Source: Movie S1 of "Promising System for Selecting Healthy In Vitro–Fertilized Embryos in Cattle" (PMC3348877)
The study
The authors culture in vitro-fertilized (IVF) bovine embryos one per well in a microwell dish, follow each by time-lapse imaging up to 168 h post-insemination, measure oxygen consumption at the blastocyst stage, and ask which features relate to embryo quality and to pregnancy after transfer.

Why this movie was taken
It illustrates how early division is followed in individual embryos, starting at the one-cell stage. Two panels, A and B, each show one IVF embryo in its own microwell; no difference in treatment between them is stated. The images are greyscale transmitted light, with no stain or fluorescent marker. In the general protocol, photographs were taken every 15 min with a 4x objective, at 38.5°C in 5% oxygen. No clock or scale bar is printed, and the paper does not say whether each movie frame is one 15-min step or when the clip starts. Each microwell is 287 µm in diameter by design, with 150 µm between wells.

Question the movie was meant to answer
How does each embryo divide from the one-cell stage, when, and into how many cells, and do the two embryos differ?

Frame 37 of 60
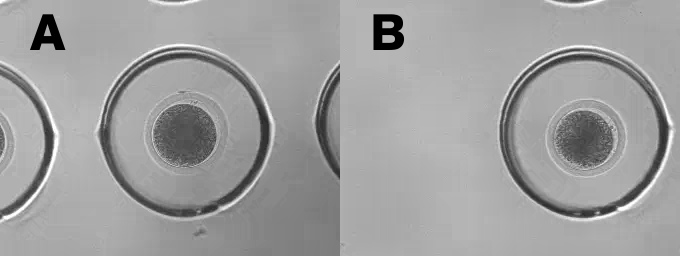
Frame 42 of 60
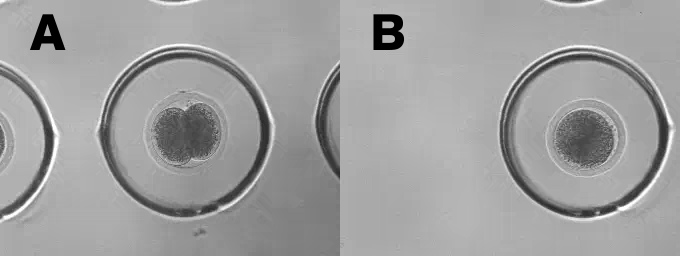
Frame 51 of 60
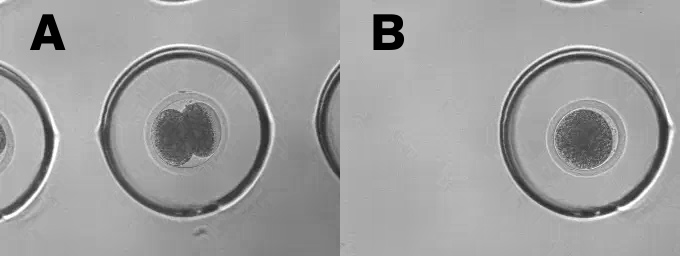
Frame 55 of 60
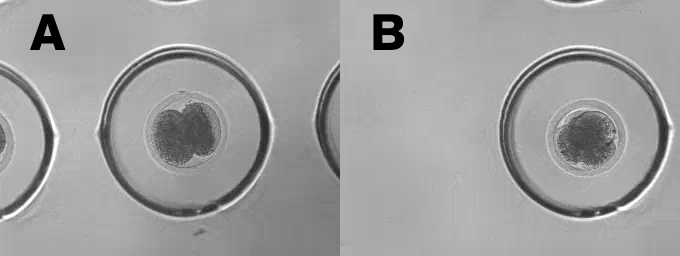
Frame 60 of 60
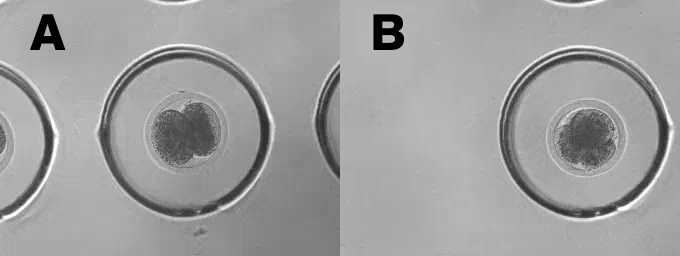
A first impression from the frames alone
B goes from one round cell to at least three lobes within one image step, with one lobe much larger. Frames show a single round cell at 51 and, in the next distinct image (52, repeated as 53), one large lobe plus two smaller ones. The clefts are still there at 60. The size pattern, roughly one half plus two quarters if the lobes are round, is informative. A symmetric tripolar division would tend to give three similar cells. This pattern fits a first furrow followed almost at once by a second in one daughter, or two parental spindles placed unevenly. Other bovine work links division into three or four cells to extra sperm genomes and genome-wide chromosome errors; nothing here shows which cause applies. A fourth lobe could be hidden.

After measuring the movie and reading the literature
Cow embryo cleaves straight past two cells
One fertilized cow egg of the two filmed goes from a single round cell to what looks like at least three cells between two successive pictures, and the source paper's own caption already describes this embryo as cleaving directly from one cell to four.

The mechanistic tests this finding needs, nuclei, spindles, faster sampling and blastomere genomes, cannot be run on this clip, and the one test of the size pattern came out against it. What remains is one event in one of two embryos.

Embryo B is a single round cell through frame 51. In the next distinct image, frame 52, a large upper lobe lies over two lower ones, and clefts are still present at frame 60. After registration the change stands far outside the noise: 7.46 against a median of 2.38, with embryo A at its baseline and drift of at most 0.15 pixel. Embryo A shows what a normal division looks like: it elongates, forms one furrow, and stays at two cells.

The count of three is sound late and weaker at the first picture. At frames 58 and 60 three clefts are found at all three thresholds. At frame 52 the third is found at only one of three, so there it rests mainly on the eye. Across B's cleaved images three clefts appear in 9 of 18 tests, against 1 of 15 in two-cell embryo A. A fourth cell is not resolved by me.

The size argument fails. Fitted lobe volumes in B sum to 0.92, 1.42 and 1.29 of the zygote in three images. The two cells of A, which must sum to one, give 1.33 and 1.44. Pressed cells seen in one projection are not spheres. So 'one half plus two quarters' cannot be used to disfavour a multipolar spindle or favour a second furrow in one daughter. Furrow order lies below the sampling interval.

The source paper reports the event. Its caption says B 'directly cleaved from one cell to four blastomeres'. The paper makes 3/4 cells a prognostic class, finds few such blastocysts fully diploid, 3 of 14 and 0 of 9, and shows lower IFN-tau expression in them.

Later work explains the class, not this embryo. In cattle, 35.8% and 19.2% of cleaved zygotes in two series divided directly into three or more cells. Haplotyping and live imaging tie this to extra paternal, private parental or tripolar spindles, mostly with extra sperm, and to anuclear blastomeres. Distant spindles can give several furrows. Direct unequal cleavage is a recognised human category.

Verdict: real, and already described by the authors as the purpose of this panel. Direct cleavage in their sense is about 93% likely; the added size pattern and its mechanistic reading are unsupported.

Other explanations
1. Staggered furrows within one mitosis (first furrow, then another within or just after the sampled step). For: at frame 52 the bottom cleft is found at only 1 of 3 thresholds, but at 54 at 3 of 3. Against: it is visible by eye at 52 and stays near the 3 px cut later, so no clear deepening is measured. Cannot be decided; about 25%, and compatible with direct cleavage. 2. A true second cell cycle: second cycles last 9.1 ± 1.3 h, so about 2%. 3. Two nucleated cells plus anucleate cell(s) or fragment. For: 9 of 25 multipolar bovine embryos carried an anuclear blastomere, and anuclear ones are smaller. No stain here; 25 to 35%, compatible with the main explanation. 4. Unaligned parental spindles in a monospermic zygote, or 5. tripolar/tetrapolar spindle with extra sperm: both known, neither testable here. The lobe-size argument cannot separate them. 6. Artefact: drift is at most 0.15 px and embryo A is at baseline at that step; omitted photographs could make the step longer than 15 min, but the authors had the full series. Under 5%.

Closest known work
PMC3348877 (source, opened): the same embryo and event, called one to four cells. Left as new: nothing established; lobe size and furrow order are not discussed there, but neither can be measured here. PMC9528162 (opened, passages): bovine zygotes dividing directly into three or four cells, blastomeres haplotyped, plus live imaging; same class, with the cause tested, which this movie lacks. PMC10036495 (opened, passages): bovine multipolar cleavage 19.2%; uneven blastomeres tended to be commoner after it (p = 0.05); anuclear blastomeres smaller. PMC8563290 (opened, passages): two distant spindles in a bovine zygote gave multiple furrows and failed cytokinesis. PMC5132229 (opened, passages): human direct unequal cleavage, 9.8% at first cleavage, 3-4 cells. PMC9604948 and PMC13256426: abstract openings only.

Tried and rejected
Solidity of the outline: 0.969 to 0.941 in B, 0.980 to 0.943 in A; detects cleavage, not cell number. Circle-fit volumes: rejected, control A sums to 1.33 and 1.44. Raw frame difference: less specific because earlier panel changes reach 9.00; replaced by a registered residual. Contrast-equalised search for a fourth cell: compression blocks prevent a count. Movie S2 as a repeat: begins after first cleavage; its cells also overlap in projection. An earlier cleavage-pattern study by Somfai was sought and not found. Tests that cannot be run here: nuclear or membrane stain, other focal planes, faster imaging, later divisions, blastomere genotyping.

